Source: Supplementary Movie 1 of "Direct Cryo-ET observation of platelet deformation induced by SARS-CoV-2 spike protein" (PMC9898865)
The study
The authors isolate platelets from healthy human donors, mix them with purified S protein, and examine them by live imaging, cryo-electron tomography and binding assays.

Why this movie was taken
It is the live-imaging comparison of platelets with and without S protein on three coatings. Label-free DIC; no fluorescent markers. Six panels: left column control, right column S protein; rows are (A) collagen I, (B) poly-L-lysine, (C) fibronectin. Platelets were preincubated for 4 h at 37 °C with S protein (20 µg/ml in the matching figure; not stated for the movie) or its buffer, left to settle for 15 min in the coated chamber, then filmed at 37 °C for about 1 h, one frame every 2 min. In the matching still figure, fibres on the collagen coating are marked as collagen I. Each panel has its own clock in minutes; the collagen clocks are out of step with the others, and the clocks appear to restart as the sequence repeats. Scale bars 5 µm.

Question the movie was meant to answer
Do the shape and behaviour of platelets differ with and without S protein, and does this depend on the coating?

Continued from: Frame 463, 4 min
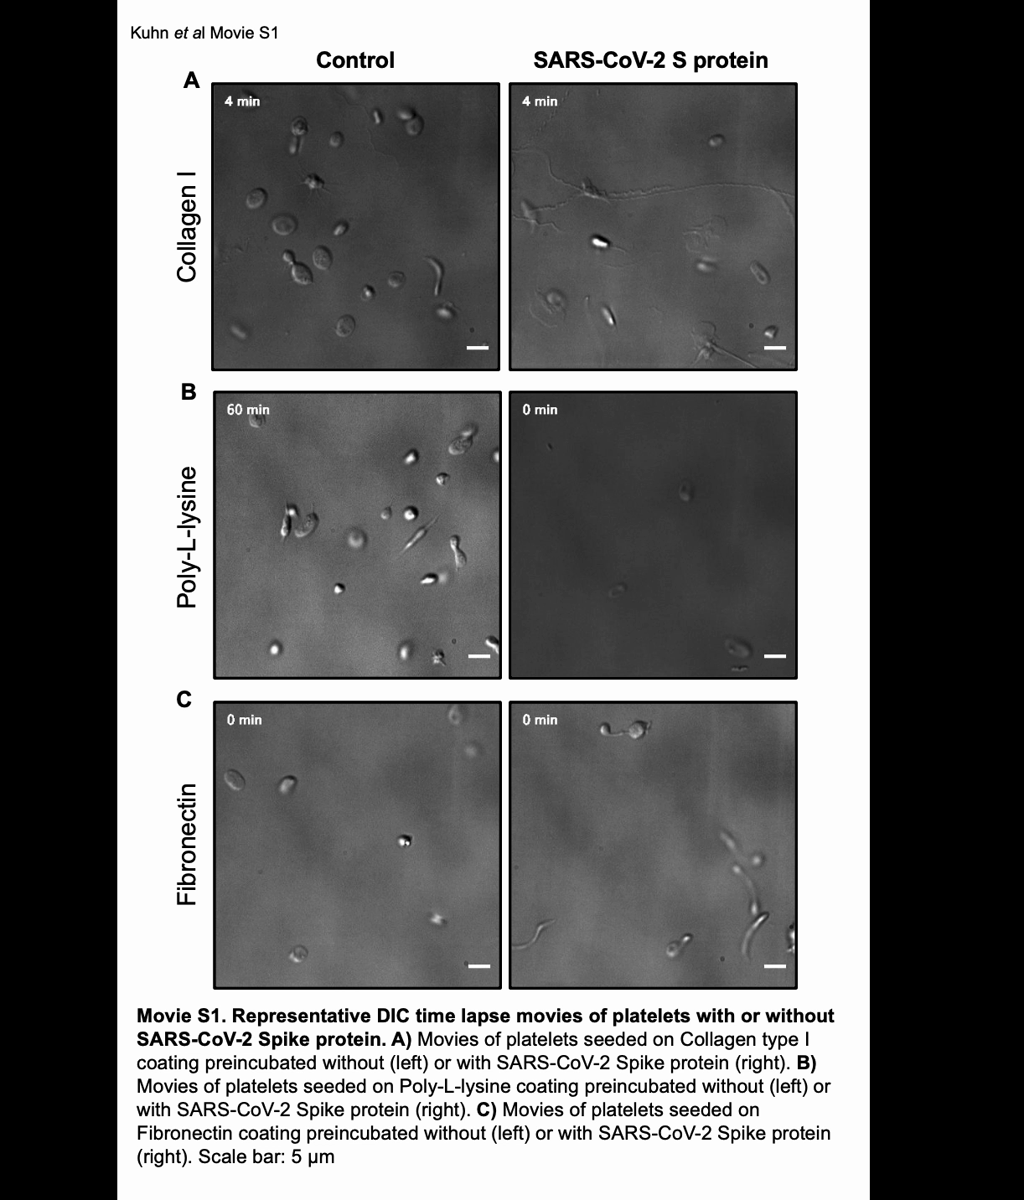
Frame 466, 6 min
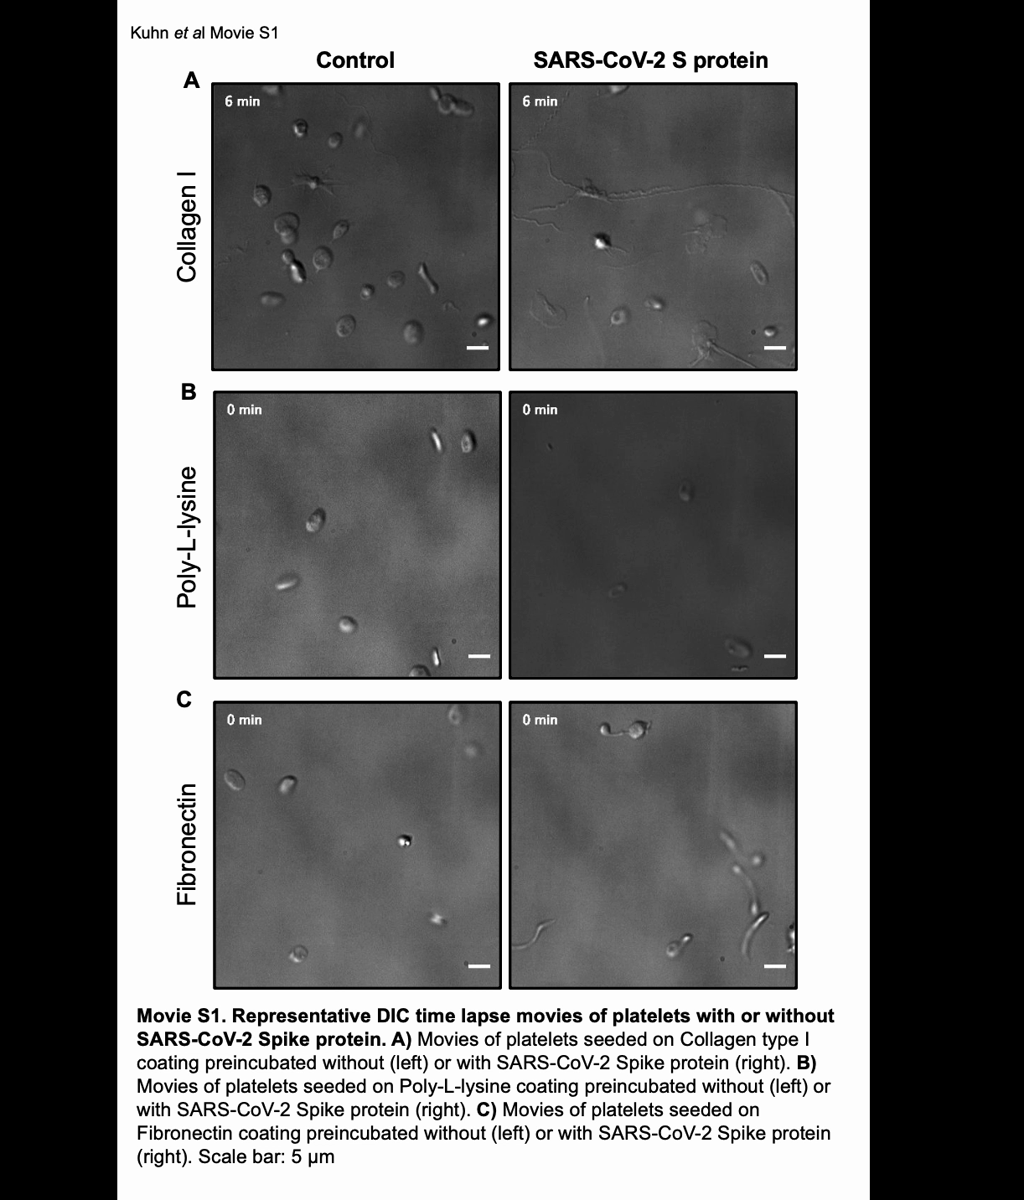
Control platelets on poly-L-lysine now provide their own starting point: as that sequence restarts at 0 min, they are sparse smooth ovals and rods, whereas at 60 min the field held a spindle, a short dumbbell and a spiky cell. Elongation therefore appears there during filming without S protein, through cytoskeletal remodelling, late settling or both.

On collagen, the curved control platelet straightens and slightly shortens within 2 min, with broader ends and a narrower middle. Its bent form is not rigid; actomyosin tension or rearranged microtubules could do this, as could one end releasing. The spiky control platelet reaches out longer processes, continuing its filopodial activation.

With S protein, the irregular platelet on a collagen fibre is gone, leaving the bare fibre, so its attachment was probably weak. The rounded platelet above the thin, folded sheet has also left, and the sheet keeps its earlier outline, so the lower cell did not spread in that interval. A third platelet stays, compact and raised against a short strand, so neighbours differ in how firmly collagen holds them.

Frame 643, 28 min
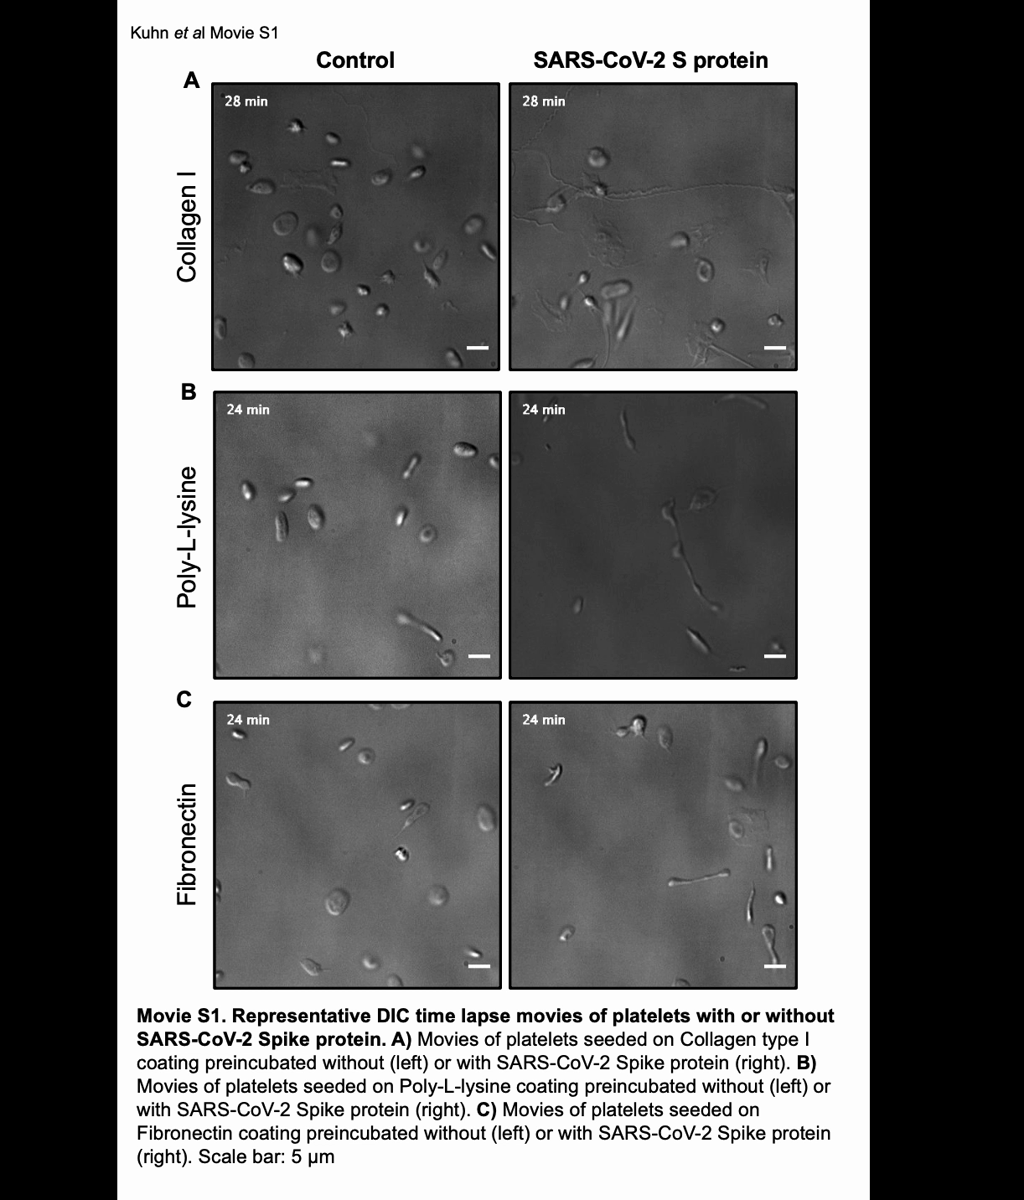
The curved control platelet on collagen activates in two phases. It bends again by 10 min, straightens, is tapered with a long tail from 16 to 26 min, then draws into a shorter, spiky body by 28 min. Slow remodelling followed by rapid contraction suggests the marginal band yields before actomyosin pulls the cell in. The spiky platelet spreads much sooner, becoming a thin sheet by about 14 min, and a smooth disc at the same site from 2 to 8 min is spiky at 10 min, so cells on the same collagen respond at different times. With S protein, the compact platelet against the strand spreads similarly, and a smooth oval becomes spiky between 6 and 10 min. Rounded platelets appear over the folded sheet at 18 min and are gone by 24 min.

On poly-L-lysine with S protein, the strand is bent at 20 min and straighter at 22 and 24 min with the same sequence of swellings, so one flexible body drifts past. On fibronectin, a smooth control oval gains a tail in place between 6 and 8 min. With S protein there, a dumbbell formed by 2 min pivots on one end until the other is also held at 20 min, so its shape predates its final attachment.

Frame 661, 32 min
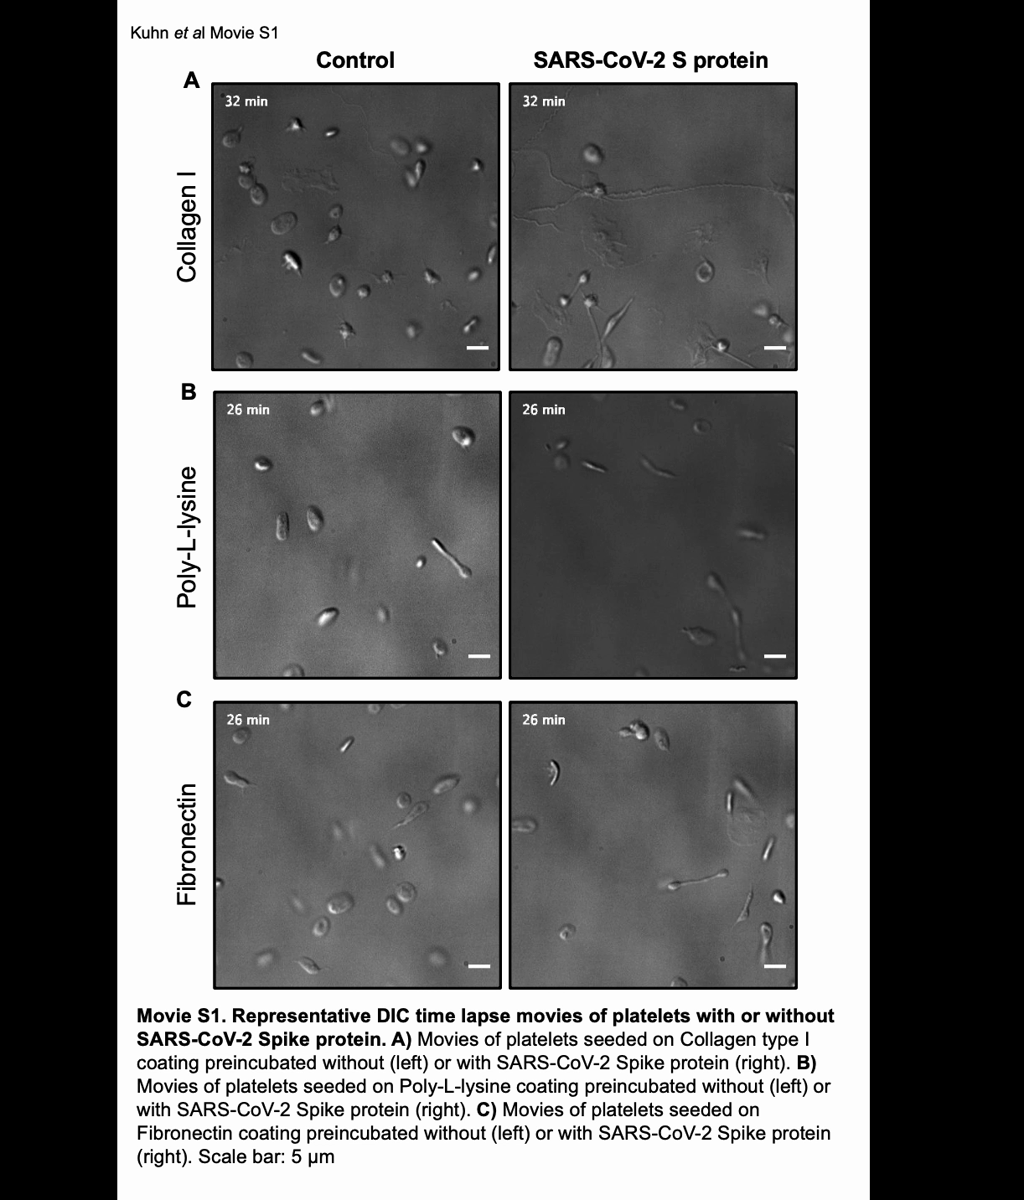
Contraction and filopodial activation continue on collagen, one cell at a time. A broad, oval control platelet roughens its edge by 30 min and draws into a narrower, ridged, spiky body by 32 min, probably as GPVI and α2β1 signalling drives actin assembly and myosin tension. An elongated, pointed neighbour shortens by 30 min and then stays compact, while a small spiky cell keeps its radiating processes. The flattened sheet persists, so contraction and spreading coexist on one coating.

With S protein on collagen, the platelet lying along one fibre leaves while the spiky one at a fibre junction stays, so attachment varies in strength. Two compact platelets now appear joined by a thin strand, either a shared collagen fibre or a membrane tether.

On poly-L-lysine, the S-protein strand has shifted and changed its bend, supporting a flexible, loosely held body. A long dumbbell also persists or replaces another among controls. On fibronectin, the S-protein dumbbell barely changes.

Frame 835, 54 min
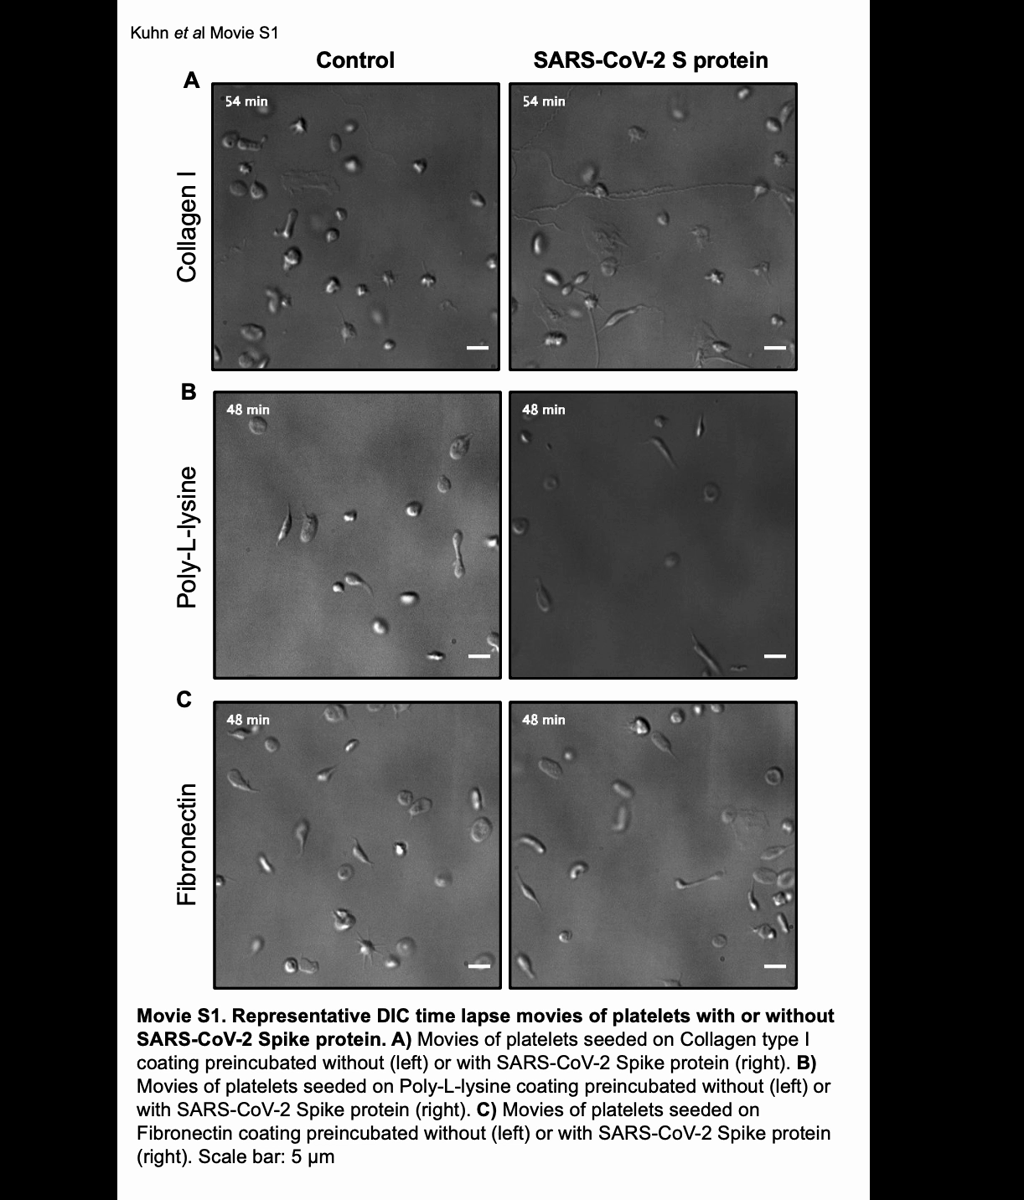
Two control platelets on poly-L-lysine show how tilting differs from true remodelling. The oval one looks thin at 30 and 32 min but is broad again by 34 min, as a disc rocking onto its edge would. Its neighbour narrows progressively, gains pointed ends by about 38 min and stays a curved spindle to 48 min. This makes tilting a weaker explanation for the spindle and favours slow rearrangement of its marginal band and actin. The control dumbbell swings about one end between 26 and 28 min, then stays put, probably as its other end makes contact.

The S-protein platelet that keeps its site on poly-L-lysine supports both readings. Its width fluctuates as it rocks, but its length rises from about 9 µm at 26 min to about 11 µm by 38 min and stays there, so it too elongates in place.

On fibronectin, a tailed control platelet draws in its tail and becomes compact, while another keeps its tail. The S-protein dumbbell keeps its length until 46 min and has begun to shorten at 48 min, and platelets gather beside the spread cell.

On collagen, compact, spiky platelets accumulate in both conditions, and with S protein one now sits on a fibre.

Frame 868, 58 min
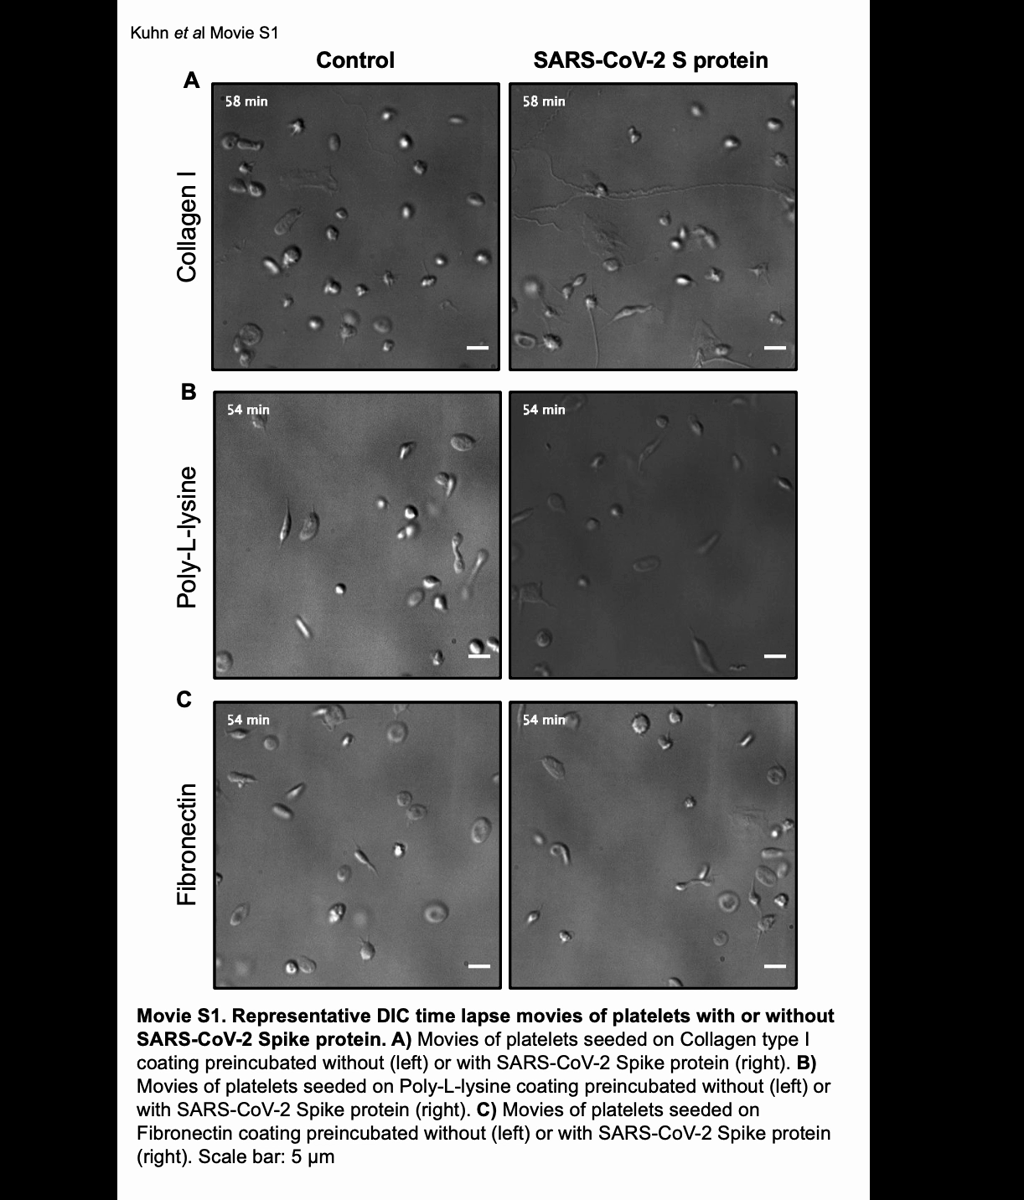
The control dumbbell on poly-L-lysine enters a faster phase of shortening, from about 11 µm at 52 min to 10 µm at 54 min. Its pointed and oval neighbours change less, so the cause is probably local, either actomyosin contraction or release of one contact. Another elongated control platelet is nearby at 52 and 54 min in different orientations and out of focus, so it is not attached along its length.

With S protein on poly-L-lysine, a tailed, teardrop-shaped platelet shifts position until 48 min, stops near the field's edge by 50 min, and is angular with thin processes by 52 and 54 min. Firmer contact probably lets it build filopodia within about 2 min of stopping, though exchange remains possible.

On fibronectin, the tailed control platelet becomes compact by 50 min, then irregular and rough-edged, so tail retraction precedes renewed protrusion. The S-protein dumbbell becomes harder to separate from an overlapping neighbour.

On collagen, a rod-like control platelet at 54 min is broad again by 56 and 58 min. It was also broad at 48 and 50 min and keeps its length, so it is a flattened cell rocking between edge and face views, not one spreading.

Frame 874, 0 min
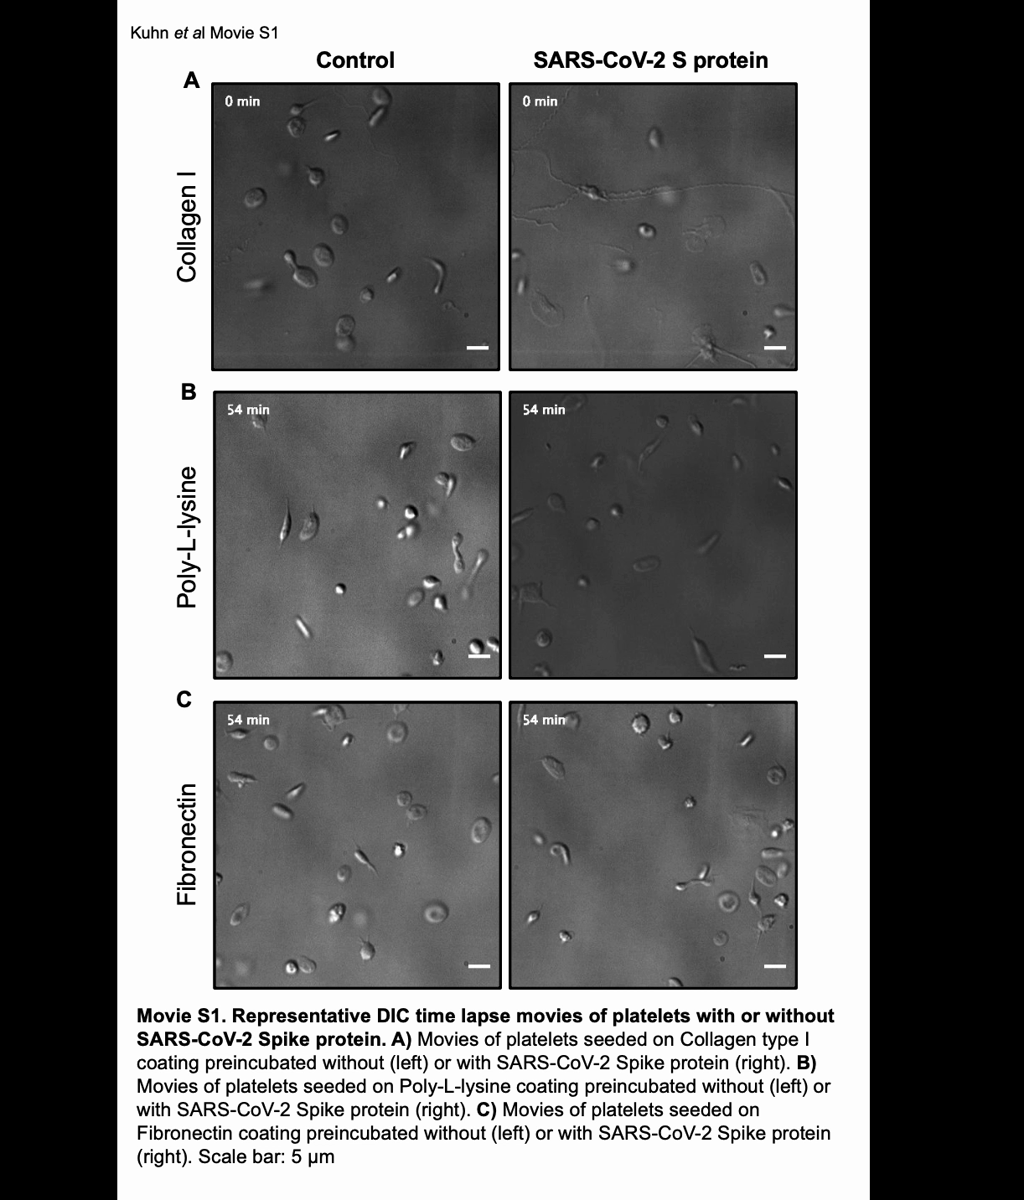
The platelets on collagen have not relaxed: that sequence restarts at 0 min, while the poly-L-lysine and fibronectin panels hold at 54 min with unchanged cells. The replay does allow start and end to be compared at the same sites.

With S protein, the broad, thin sheet below the long collagen fibre is absent at 0 min, when only faint strands lie there. It therefore spread during filming, probably through GPVI and α2β1 signalling to actin. Two other sites show the reverse. One cell is widely flattened at 0 min, but had shrunk to a small ruffled body by about 34 min and has raised platelets over it at 58 min. The folded sheet has also lost most of its area by the end. Spread platelets can therefore draw back in, probably by myosin contraction as adhesions let go, and later arrivals then hide them.

Among controls, compact spiky cells end up where the curved platelet and its rod-like neighbour began, consistent with activation in place without S protein.

